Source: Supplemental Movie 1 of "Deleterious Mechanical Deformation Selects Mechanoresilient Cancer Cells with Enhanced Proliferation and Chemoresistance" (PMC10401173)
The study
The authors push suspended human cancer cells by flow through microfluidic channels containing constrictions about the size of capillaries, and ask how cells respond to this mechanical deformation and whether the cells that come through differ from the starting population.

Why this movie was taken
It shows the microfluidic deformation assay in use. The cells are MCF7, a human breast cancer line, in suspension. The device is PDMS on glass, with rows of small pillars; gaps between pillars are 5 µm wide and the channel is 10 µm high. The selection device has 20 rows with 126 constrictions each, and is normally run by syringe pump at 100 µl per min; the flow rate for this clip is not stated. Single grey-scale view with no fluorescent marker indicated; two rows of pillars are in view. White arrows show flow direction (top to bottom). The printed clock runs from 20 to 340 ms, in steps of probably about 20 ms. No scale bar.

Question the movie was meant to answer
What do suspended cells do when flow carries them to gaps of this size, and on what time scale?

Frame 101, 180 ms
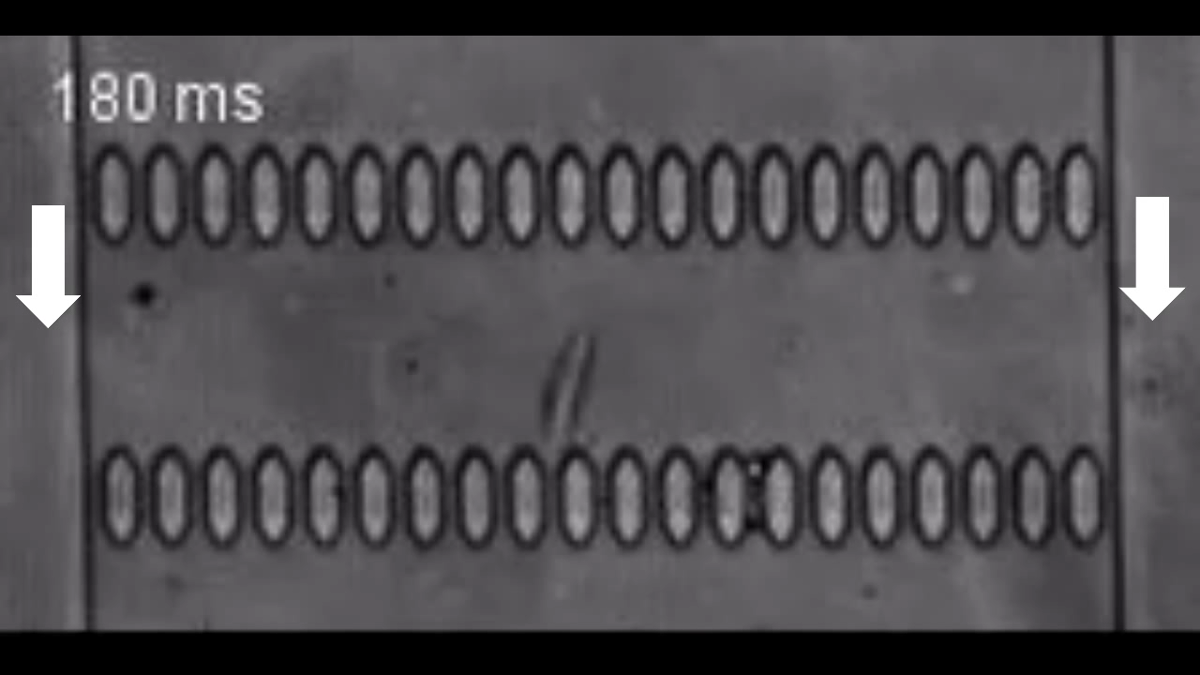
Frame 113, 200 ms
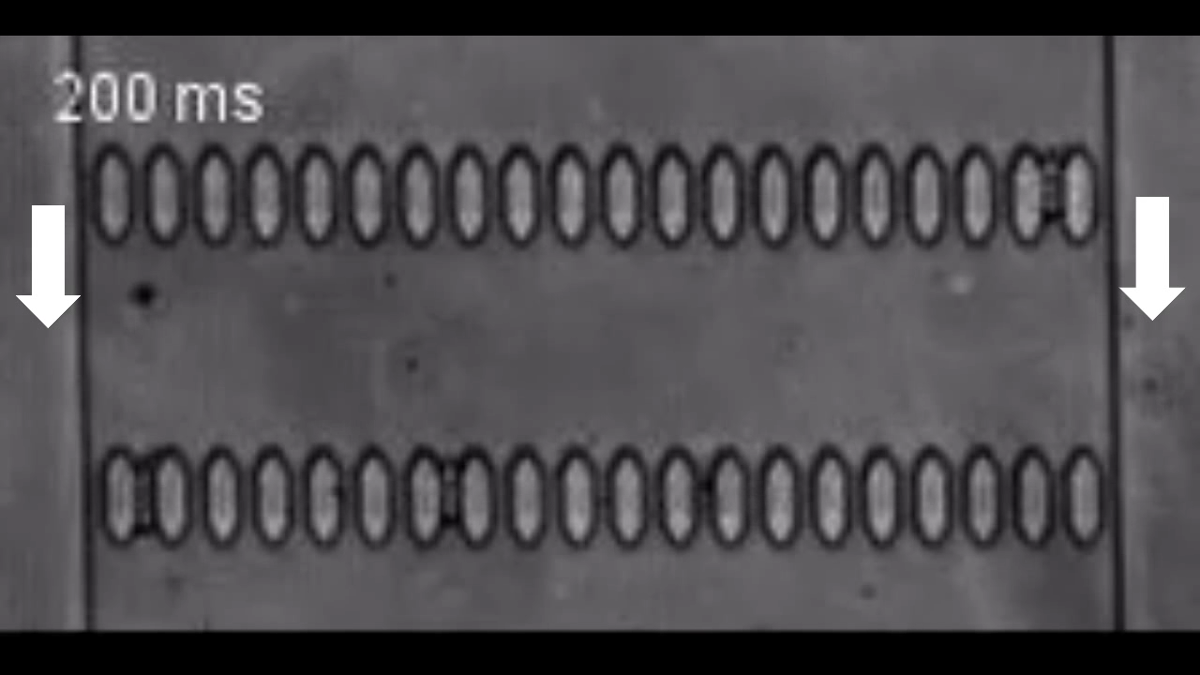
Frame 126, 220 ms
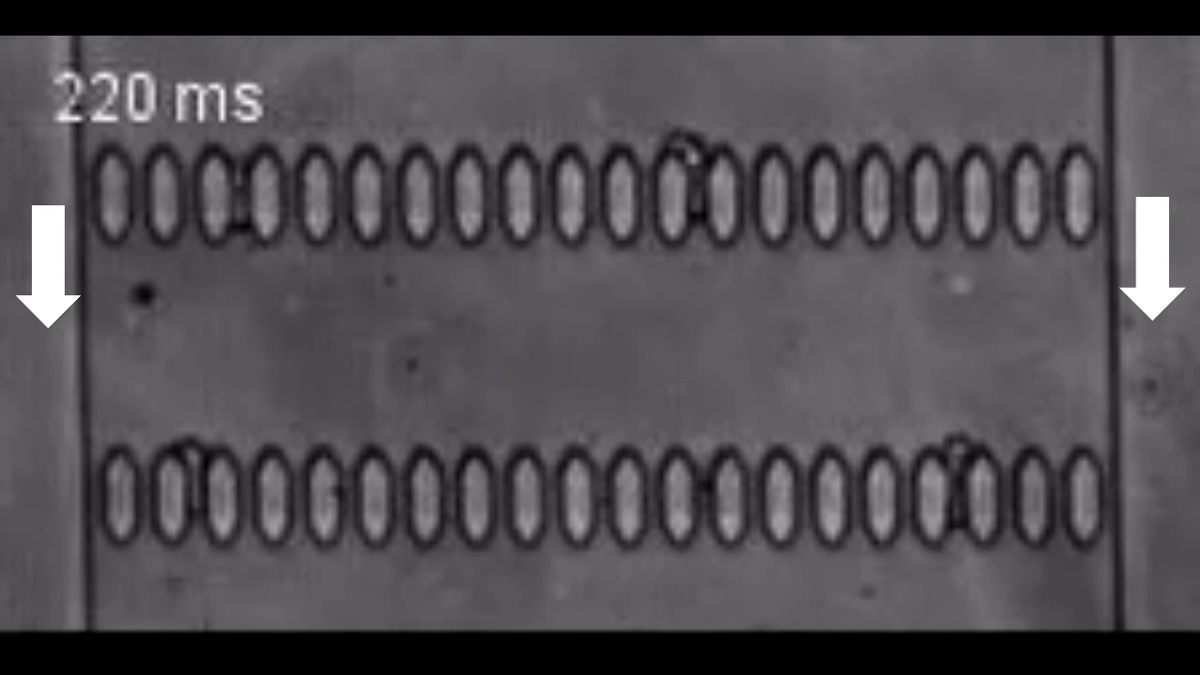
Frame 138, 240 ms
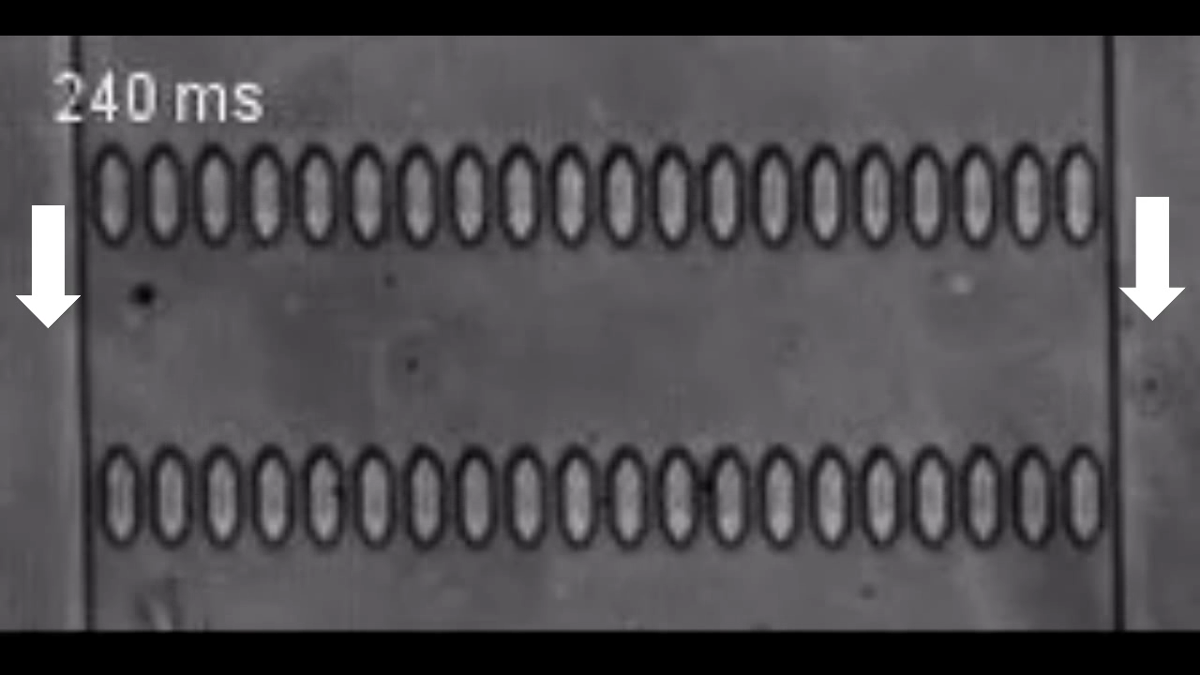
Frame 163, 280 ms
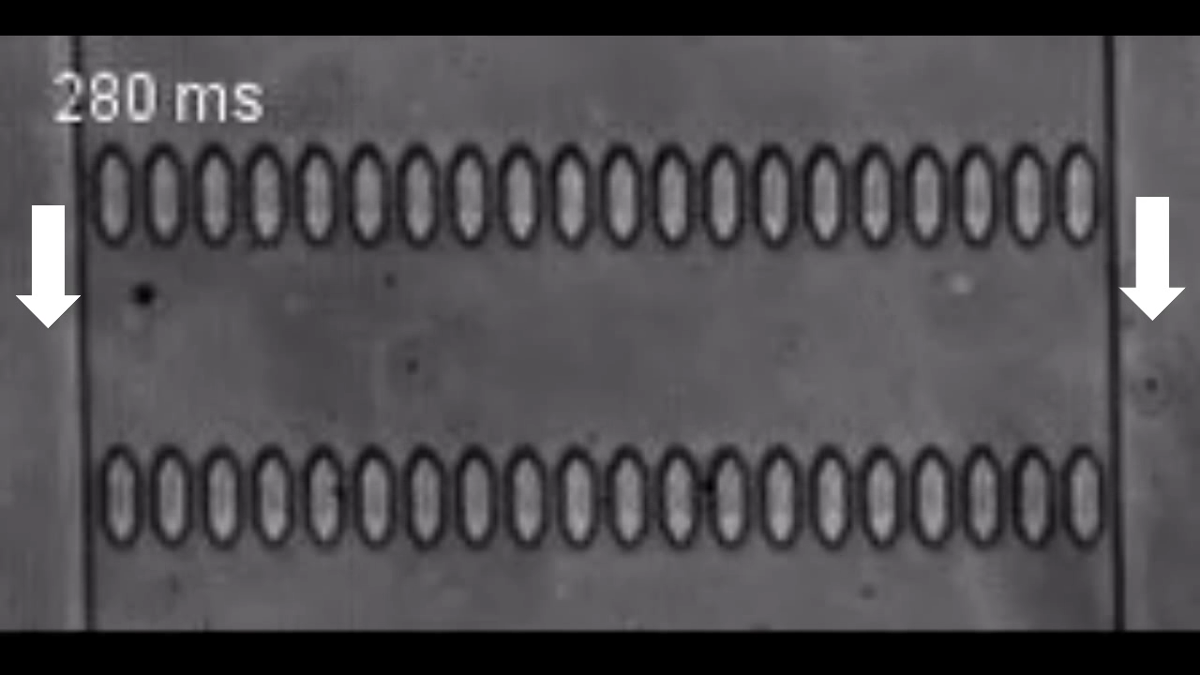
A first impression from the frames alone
The same exposure gives sharp cells in gaps and streaks in open fluid, an internal measure of how strongly the constriction brakes a cell. Frames: at 180 and 300 ms free cells are streaked while cells in gaps are sharp in the same image. About 13 or 14 cells are caught in each row, but only two streaks plus one wall body in the strip, which is about twice as long as a pillar. Established: continuity makes the mean fluid speed higher in open gaps than in the strip, so a cell carried passively would blur more in a gap. Inference: gap cells are braked well below fluid speed. Residence counts suggest several-fold longer time in a gap than in the strip, although blur hides some strip cells and inflates that ratio.

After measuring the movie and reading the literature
Cells brake in gaps, then leave fast
In 2 of 17 snapshots, cancer cells free in the channel are smeared along the flow while cells wedged in 5 µm gaps in the same exposure stay sharp, so these cells were held back in the gaps; this is a known behaviour and the cause was not tested here.

Suspended MCF7 cells are wider than the gaps they are driven through, so each must stretch to pass. The first reader saw sharp cells in gaps and streaked cells in the strip, and proposed the contrast as a gauge of braking.

Three needed tests cannot be run: exposure and flow rate are not stated, there is no fluid tracer, and no cell is followed between rows. Absolute speed, lag behind the fluid and the cause of braking are therefore inferred.

What is seen is small but real. The movie is 17 distinct images. In 2 of them a streaked cell in the strip shares the exposure with a sharp cell in a gap. The streaks leave no ghost in neighbouring images. Both have ends fading over about 45-50 px, so each moved at least that far. Gap cells have edges as sharp as the pillars, median 7 px, in 22 of 25 within 6-8 px. That test is weak, since 10 px of blur barely changes it; it supports at least about twofold slower movement, not a precise factor. Three cells have wider edges, one of them on its way out.

Each row holds 13 residents in all, the strip 2 to 4. Gap residence is about 3 to 6 times strip residence, with limits from 1.1 to 56. Hidden strip cells are unlikely to explain this up to 800 px of blur. In 19 of 21 cases the gap is empty 20 ms later, so holds are mostly short. In Movie S3A, 1 of 3 other movies opened, a cell is sharp when held and smears on release; the other two could not test it.

Two corrections apply. In 23 of 26 cells the upstream end is at the entrance, so the movie shows slow entry, not slow passage throughout; HeLa cells were slowest on entry and fastest inside (PMC6255798). And streaks may be long bodies as well as blurred: they are narrow like an exiting cell. Body lengths lean that way (gap median 79 px) but the wall body, 52 px, leans the other, so streak length is not a usable speed. That wall body is also sharp in the open strip.

The source paper, in the parts read and Figures 1 and S1-S4, does not analyse this, but plots entry times (S2), reduced flow with cells (S1f) and a cell held 2.86 s (S3d). Arrest at constrictions is known in breast cancer cells (PMC7156718) and friction models exist (PMC8877651).

Conclusion: a sound sighting of a known behaviour, giving a rough lower bound on relative speed. High-speed recording with a stated exposure would be needed for more.

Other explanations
1. Streaks are slow elongated bodies with no blur: about 5%. For: exiting cells are long and narrow. Against: end ramps of 45-50 px and loss of the dark cap and bright spot.
2. Blur hides strip cells and makes the count ratio: about 8%. Against: injections found up to 800 px; faster cells untested.
3. Defocus: about 3%. Against: sideways dark edges stay crisp; not separately tested.
4. Codec or frame blending: about 1%. Against: the streak regressed on the previous and next images gives -0.015 to 0.016.
5. One jammed cell counted repeatedly: about 10% as a material effect. For: row-1 gap x=342 at 300, 320 and 340 ms. Against: at most 3 of 26; 19 of 21 gaps cleared in 20 ms.
6. Too few strip cells, chance: the lower limit with 4 strip cells is a residence ratio of only 1.1, so the count evidence alone is weak in its strictest form.
7. Wall body: sharp in the open strip, so position alone does not set sharpness; wall drag or adhesion is inferred.

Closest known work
Nearest: PMC6255798 (opened): HeLa in a 7 µm constriction, 4 mm/s on entry, 70 in transit, 26 on exit. Same: entry is the slow step. Differs: long single constriction; cells are fastest inside it, which speaks against 'braked' for the whole passage.
PMC7156718 (opened): SK-BR-3 and MDA-MB-231 in serial constrictions; arrest in the first dominates, later ones crossed smoothly. Same: breast cancer cells arrest. Differs: here two adjacent rows hold 13 each, row number unknown.
PMC8877651 (opened): theory and MCF-7 tests; friction and size slow transit. Same: proposed mechanism. Differs: straight slits.
PMC7698501 (abstract only): particle speed from elongation in one image, with two wavelengths of different irradiation times. Same: streak length as speed. Differs: calibrated.
Left as new: only the within-frame comparison in this device, a method detail. Search covered open PMC titles and abstracts.

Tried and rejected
Edge width as a tight blur bound: rejected, insensitive to 10 px. Streak length minus body length as displacement: the fit is symmetric in the two lengths, and body lengths do not decide it (gap median 79, wall body 52 px). Absolute speed and residence in ms from Little's law: flow and exposure unknown. Low-threshold segmentation: picked up pillar noise and was cut off at 340 ms, so the 26 cells were listed by eye and remeasured; several short lengths there are broken outlines. Ghost test for blending: none found.

